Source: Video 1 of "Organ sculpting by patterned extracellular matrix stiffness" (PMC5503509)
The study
The authors study how the Drosophila egg chamber (follicle), a germline cyst enclosed by a follicle-cell epithelium and an outer basement membrane (BM), gets its shape. They measure mechanical properties of cells and BM in living follicles, and alter BM components genetically.

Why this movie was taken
It is the wild-type example of an osmotic stress assay. Live follicles dissected in culture medium are stuck to a poly-lysine-coated glass-bottomed dish, and the medium is replaced with deionized water to challenge the BM. Nuclei are marked with histone-mRFP (apparently the white/grey signal); the BM is marked with Collagen IV-GFP (green). Single panel. The methods give an image every 15 or 30 s with a 10x objective; the printed clock runs from 00:00 to 25:00, apparently min:s after the start of filming. The stage of this follicle and a scale bar are not given.

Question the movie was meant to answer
How do the size and shape of a wild-type follicle and its BM respond over time in water, and where on the follicle do any changes occur?

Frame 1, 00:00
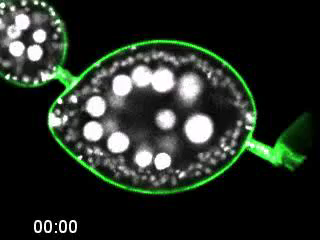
The egg chamber is a pressurised cellular vessel inside a thin matrix shell. At its core are fifteen polyploid nurse cells and one oocyte; a follicle epithelium surrounds them, its basal side resting on a Collagen IV-rich basement membrane (BM). In normal development the growing germline pushes outward, and the epithelium and BM resist and shape that growth.

Deionized water removes the external osmolytes, so water should enter the cells and load the BM from within. Where the shell stretches or fails then reports on its local mechanics, though cell swelling and membrane lysis also contribute.

The follicle is already elongated, and Collagen IV forms a smooth, taut, unbroken contour around it. The large histone-marked nuclei belong to nurse cells, with only some in this plane. The nucleus-poor region at the end away from the younger follicle is probably the oocyte, making that end posterior. Stalks continue the matrix at both ends; the posterior one ends in a Collagen IV sheet, perhaps torn from an older neighbour.

Follicle-cell nuclei lie well inside the BM along the flanks, but close to it in the younger follicle. The cells may already be swelling basally or separating from the BM, since the time of water addition is not given.

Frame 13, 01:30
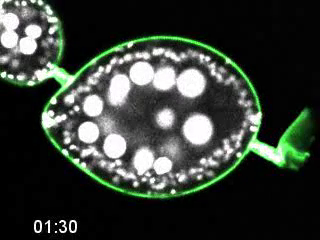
The follicle is taking up water and swelling, and its BM stretches to hold the extra volume. Over 90 s the Collagen IV shell lengthens by about 6% and widens by about 5%, but the pace is already falling: the cross-section gains about 4.4%, then 3.3%, then 2.7% in successive 30 s steps. If the follicle is a symmetrical ellipsoid, that is roughly 15-17% more volume. Because both axes gain almost equally, its elongated shape is so far preserved, with no bulge picking out a weaker region. The Collagen IV contour stays continuous and both stalks stay attached, so the shell is yielding without visible failure; whether the stretch is elastic cannot be told yet.

The follicle-cell nuclei move outward with the BM and the gap beneath it barely changes, so expansion of the interior, probably including the germline, seems to drive most of this growth. Several nurse-cell nuclei in focus look about 6-10% wider, so nuclei probably take up water along with their cytoplasm. They also look brighter, and the germline cytoplasm hazier; altered signal scaling or nuclei shifting through focus could exaggerate both, and chromatin changes or histone leakage remain possible.

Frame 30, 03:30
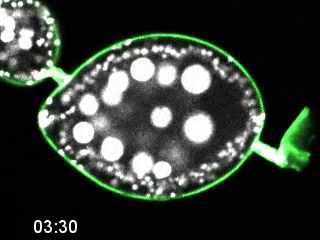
The follicle is still swelling, but more slowly, as its BM comes under greater load. Over these 120 s the Collagen IV shell lengthens and widens by about 3% each, perhaps 9% more volume on the same ellipsoid assumption, so lengthening has fallen to under half its earlier rate. A stretching BM probably pushes back harder, while incoming water dilutes the cells and weakens the osmotic drive; solute leakage could also contribute. The shell remains smooth and unbroken, with the elongated shape kept and neither pole visibly giving way.

The nurse-cell nuclei spread apart, moving outward toward the poles and flanks, and an overlapping pair begins to separate. Most keep nearly the same diameter, so the germline volume gain is probably mainly cytoplasmic; the central nucleus that grows sharper is probably entering focus. This spreading strengthens the case for germline swelling. Along one flank the follicle-cell nuclei move out slightly more than the BM, suggesting that the germline presses the epithelium against its shell.

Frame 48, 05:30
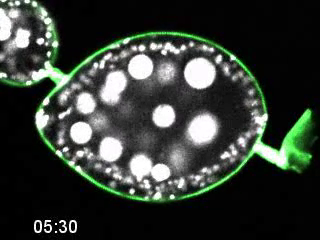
The BM still yields evenly as the follicle takes up water: over these 120 s the Collagen IV shell lengthens and widens by about 2% each, roughly 7% more volume on the same ellipsoid assumption. That is about a quarter to a third slower than over the previous two minutes, yet the follicle has not reached a balance between BM tension and water entry. Neither pole bulges, and the shell and both stalks hold.

The germline changes more abruptly. Mostly in the last 30 s, the two largest nurse-cell nuclei, near the presumed oocyte, move apart far more than the shell grows, while one neighbour dims and the central nucleus sharpens. Swelling cytoplasm may be pushing nuclei apart and through the focal plane. Nuclei in the younger follicle also change appearance, so a small focus shift probably contributes; the dimming is not evidence of nuclear rupture. The overlapping anterior nuclei described earlier as beginning to separate have not continued to do so.

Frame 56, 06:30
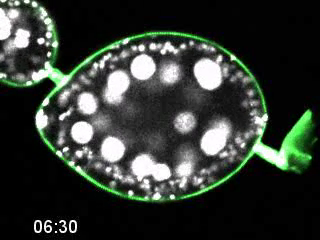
The follicle abruptly stops swelling just as its germline is rearranged inside. The Collagen IV shell was gaining about 1% in cross-section every 30 s up to 05:30; over this minute it gains nothing and all sides may even ease in slightly. A gradual balance between BM tension and water entry should slow the swelling smoothly, so this sudden halt more likely shares a cause with the internal movement: osmotic drive lost as membranes fail, contents shifting out of the section, or a leak not visible here.

The nurse-cell nuclei meanwhile drift toward the presumed oocyte. The central nucleus moves steadily by about a tenth of the follicle's length and dims, while anterior nuclei shift only about 1%. The two largest nuclei press toward the posterior-lateral epithelium, and their outlines become elongated; the lower one's blurred extension could be another nucleus overlapping it or chromatin spreading out of focus.

Because the shell and younger follicle hardly change, a whole-field focus shift explains less here than I suggested at 05:30, and further expansion cannot be pushing these nuclei. Germline membranes may be failing and letting cytoplasm shift posteriorly. However, the faint histone haze around the nurse cells does not visibly spread through the dark presumed-oocyte region, so mixing between the two is not shown, and no membrane marker reports rupture.

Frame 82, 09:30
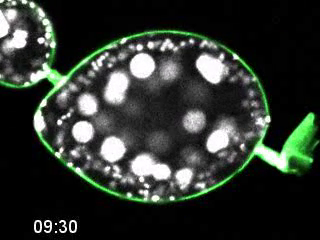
The follicle has resumed swelling after its one-minute pause, and its BM yields slowly again. Between 06:30 and 07:00 the Collagen IV shell restarts at about 0.7% more cross-section per 30 s, below the 0.9-1.3% seen just before the pause, and this falls to about 0.5% by 09:30. Over the three minutes length and width each gain about 2%, perhaps 6% more volume on the same ellipsoid assumption. BM tension and water entry were therefore not in balance at 06:30; the pause was an interruption, probably tied to the germline shift. The elongated shape persists, neither pole gives way and both stalks hold.

The germline rearrangement is settling. The central nurse-cell nucleus advances another 4% or so of the follicle's length toward the presumed oocyte, mostly in the first minute. The upper large nucleus takes on an oblong form early and then keeps it, probably confined beside the epithelium. The blurred extension of the lower one partly separates, favouring an overlapping neighbour over spreading chromatin. This slowing fits a brief cytoplasmic flow losing its pressure difference, although membrane rupture remains a guess. Faint deeper nuclei become clearer, so movement through the focal plane also contributes.

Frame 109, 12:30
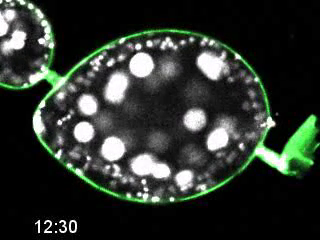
The BM now fails: after about three more minutes of slow stretching, it opens at the posterior pole, beside but not at the stalk. The Collagen IV shell gains only about 1% in length and width, perhaps 3% in volume, before histone-marked material pushes through its contour in the last 30 s, with a small fragment already outside. Follicle-cell nuclei or released chromatin are probably being carried out by pressurised fluid.

The breach opens where small bright nuclei have lain against the BM since the first minutes. Their place at the pole fits polar cells, the specialised follicle-cell pair at each pole (PMC9473917), though no marker identifies them. By 09:30 one of these nuclei sat squarely in the BM line, where the contour now bends; its brightness hides whether Collagen IV was already interrupted beneath it. The nuclear cluster just inside shifts and breaks up by 12:00, shortly before expulsion.

The shell has not visibly recoiled and the nurse-cell nuclei barely move, so the breach is probably small and little volume has escaped. Other work finds wild-type BM softer at the poles (PMC6659696), which fits failure here, though stalk attachment or dissection damage could contribute.

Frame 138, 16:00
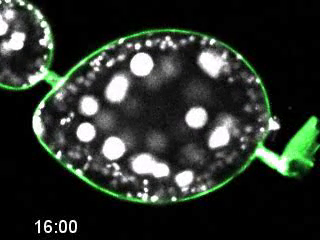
The follicle is leaking at its posterior breach without collapsing, probably because escaping nuclear material partly plugs the hole while water still enters. Histone-marked fragments spray out around 13:30 and become scarcer by 14:30, while the material at the opening grows into a cone outside the Collagen IV contour that barely changes after about 15:00. These are probably follicle-cell nuclei or their chromatin, since posterior follicle-cell nuclei just inside rearrange while the large nurse-cell nuclei stay within.

The BM does not recoil. It stretches by only about 0.4% more on each axis, half of that in the first minute, and then holds, so outflow may now roughly offset water entry. Close to the hole the defect does grow: on its stalk side Collagen IV fades to about half between 12:30 and 14:30 while the flanks keep their signal, so the tear or a thinned zone has probably spread a little toward the stalk. Holding size could also mean that much of the stretch is irreversible; this interval cannot separate the two.

Several nurse-cell nuclei, including anterior ones, creep about 1% of follicle length or less posteriorly, which fits slow flow toward the leak but is close to measurement error.

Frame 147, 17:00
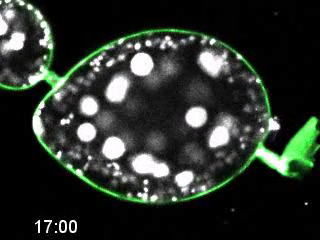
The follicle stays in a near-steady state: its breached BM keeps its size and shape for another minute, and the posterior leak neither widens nor visibly drains it. The Collagen IV contour shows no measurable change in length or width, and the plug of histone-marked material outside the breach keeps nearly the same form. A few faint specks appear in the surrounding medium, but none can be traced to the opening, so they are not good evidence of renewed expulsion.

Inside, most nurse-cell nuclei stay put. One small anterior nucleus shifts posteriorly by roughly half a percent of follicle length, too little to establish continuing flow toward the leak.

This persistence fits a breach that is largely plugged, with any remaining outflow matched by water entry. Equally, the pressure may already have dissipated, leaving a permanently stretched BM that has nothing to recoil from. A static contour cannot tell whether the shell is still under tension.

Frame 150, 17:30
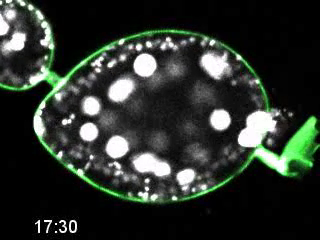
The posterior breach gives way and the follicle discharges: pressurised germline contents surge toward the opening, carrying nurse-cell nuclei with them. Two large nuclei, one previously blurred, move posteriorly by about 13-15% of follicle length and lodge at the hole, the central nucleus follows by about 10%, and anterior nuclei shift only 1-1.5%. This gradient fits flow converging on an outlet. Posterior follicle-cell nuclei are lost from just inside, while fragments appear outside, so the epithelium there has probably been swept out. Any membrane still separating nurse cells from the presumed oocyte has probably failed too.

The Collagen IV contour is interrupted from the old breach almost to the stalk, so the tear has probably widened through the faint stretch, although bright nuclei could mask some BM. Elsewhere the BM draws in slightly, by about 1% in length and width, perhaps 3% of volume. This weakens my 17:00 alternative that pressure had dissipated: the shell probably retained elastic tension. The nuclei may now partly plug the tear and limit recoil.

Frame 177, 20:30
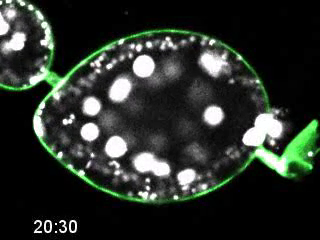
The discharge has subsided, and the escaping nuclei now seem to act as a slow-moving cork in the posterior tear, behind which the follicle partly refills. The Collagen IV shell regains about 0.7% in cross-section, around 40% of what it lost at 17:30, with more than half of that in the first minute, and then holds. The gain is small, but every side of the shell moves outward, so water is probably still entering behind a partial seal; this favours renewed loading over a fully passive, irreversibly stretched BM. The tear does not visibly widen.

Part of the plug rounds up into a distinct lobe outside the BM, mostly in the first minute, while its inner lobe creeps outward by about 2% of follicle length. One nurse-cell nucleus is probably squeezing through, pushed by the returning pressure.

The germline behind it relaxes the other way: the central nucleus retreats anteriorly by nearly 3%, fastest in the first 30 s, and several neighbouring nuclei follow by 1% or less. The flow seen at 17:30 has therefore not continued. The nucleus may be pulled back by stretched membranes and cytoskeleton, or carried by return flow off the blocked outlet as the follicle refills.

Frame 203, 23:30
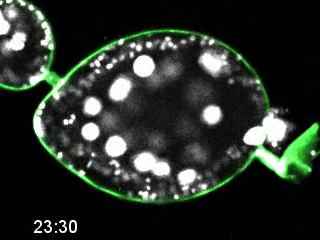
The germline is still slowly extruding nuclear material through the posterior tear, which supports residual pressure behind the plug. The part of the plug that sat in the opening moves outward and merges with the lobe outside. It creeps for most of the interval, then takes a larger step in the last 30 s, leaving a narrow waist between the external mass and the nucleus still inside. This is probably a nurse-cell nucleus completing its passage, with the next one held at the tear because that inner nucleus hardly moves.

The Collagen IV shell neither shrinks nor tears further, within about 1%. A nucleus this size is only about 0.1% of the follicle's volume, so its loss alone would not show as BM recoil. Water entry may offset any fluid leak, or most of the stretch may be irreversible.

The central nucleus's retreat has slowed to under 1% of follicle length, so the earlier relaxation is nearly finished. The other nurse-cell nuclei remain almost still, arguing against renewed bulk flow.

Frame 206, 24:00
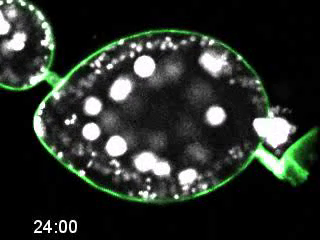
The posterior plug gives way partly and the follicle vents again, in a smaller surge than at 17:30. The nucleus held just inside the tear moves by about 5% of follicle length, away from the stalk and into the opening, where it becomes wedge-shaped and merges with the external mass. It is probably being squeezed through by residual pressure.

The central nucleus reverses its retreat and moves about 1.5% posteriorly, while nuclei farther from the tear shift 0.5% or less. This gradient again fits flow converging on an outlet, so the bulk flow I argued against at 23:30 has briefly resumed. The torn Collagen IV sheet beyond the stalk swings away from the breach, perhaps pushed by escaping fluid.

As the nucleus leaves the stalk side of the tear, only faint Collagen IV is seen there, supporting a real defect rather than masking by bright nuclei. Elsewhere the BM draws in by less than 1%, near measurement error, so little volume is lost.

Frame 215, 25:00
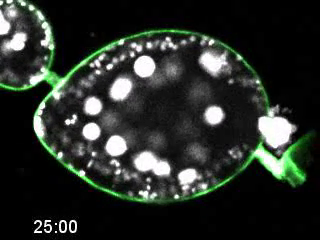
The second surge has faded, and the last nucleus in the posterior tear is still easing out as the germline behind it relaxes. The trailing end of this nucleus moves outward by 2-3% of follicle length, faster in the first 30 s, while the far side of the external mass hardly advances. The nucleus is therefore probably being packed into the plug, squeezed by residual pressure.

The central nucleus drifts back anteriorly by about 1%, repeating on a smaller scale the relaxation after the 17:30 discharge, and the other nurse-cell nuclei stay put. The flow that resumed at 24:00 was thus a brief pulse. The torn Collagen IV sheet beyond the stalk shifts and fades, probably drifting partly out of focus.

The BM neither recoils nor tears further. This follicle ends well over 10% longer and wider than at 00:00, still elongated and visibly breached only posteriorly. Irreversible stretch or pressure held by the plug could explain this.

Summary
The egg chamber behaves as a pressurised vessel: germline and follicle epithelium take up water, and the Collagen IV-rich basement membrane (BM) contains the swelling. Expansion was fastest over the first 90 s, when length and width each grew 5-6%, then slowed. It halted abruptly between 05:30 and 06:30, resumed at a lower rate, and faded to almost nothing soon after 12:30. By 16:00 both axes were roughly 14% longer, perhaps 45-50% more volume if the follicle is an ellipsoid, with the elongated shape almost unchanged.

During the halt, nurse-cell nuclei moved toward the presumed oocyte, possibly because germline membranes failed. At about 12:30 nuclear material broke through the BM at the presumed posterior pole, beside the stalk and where bright, polar-cell-like nuclei had lain against it. The breach leaked while partly plugged and its stalk-side edge lost Collagen IV. It discharged at 17:30, carrying nurse-cell nuclei into the opening. The BM drew in by 1% or less on each axis and then regained about 40% of that loss. A smaller surge followed at 24:00. After each surge the central nucleus drifted back anteriorly. The follicle ended at 25:00 still enlarged and elongated.

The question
This movie answers clearly for this follicle, but only partly for wild type. Frames 00:00 to 16:00 show near-proportional swelling: length-to-width ratio stays about 1.36, so neither axis yields preferentially. Expansion decelerates overall (00:00, 01:30, 03:30, 09:30), with the pause at 06:30. The only visible breach is terminal, at the presumed posterior pole (12:30), and it enlarges at 17:30; flanks and anterior pole hold to 25:00. This fits a locally weaker pole, as other work reports softer BM there (PMC6659696), but stalk traction or dissection damage could also explain it. In another recording from the study, two smaller wild-type follicles burst within about 4 min at the end facing younger follicles, while larger ones stayed intact for 30 min, so neither the pole nor the timing is fixed. One optical section, one follicle and an unknown time of water addition cannot establish rates.

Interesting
1. Swelling paused for a minute exactly while nuclei shifted posteriorly inside an intact-looking BM (05:30-06:30), then restarted. Germline membranes may have ruptured, ring canals may have carried flow, or contents may have moved out of the section. The nurse-cell haze did not visibly enter the presumed oocyte. Pause and movement: fairly sure; cause: a guess. Test with a germline membrane marker, an injected dye and z-stacks.

2. The BM hardly recoiled at 17:30, then re-expanded slightly behind the plug. Some elastic tension and continued water entry seem likely, but how much of the stretch is irreversible is unresolved. Poor recoil: confident; refilling: fairly sure, though small. Test by restoring isotonic medium before bursting, or puncturing the follicle with a laser, while tracking bleached marks on the BM.

3. Several anterior nurse-cell nuclei widened by about 6-10% in the first 90 s and look perhaps 10-20% smaller in diameter at 25:00 than at 05:30, although the follicle stays swollen. Nuclear envelopes may leak, or chromatin may compact as ions change. Low confidence: bleaching, focus or signal saturation could mimic this. Test with an envelope marker, a nuclear-localised fluorescent protein and unsaturated z-stacks.

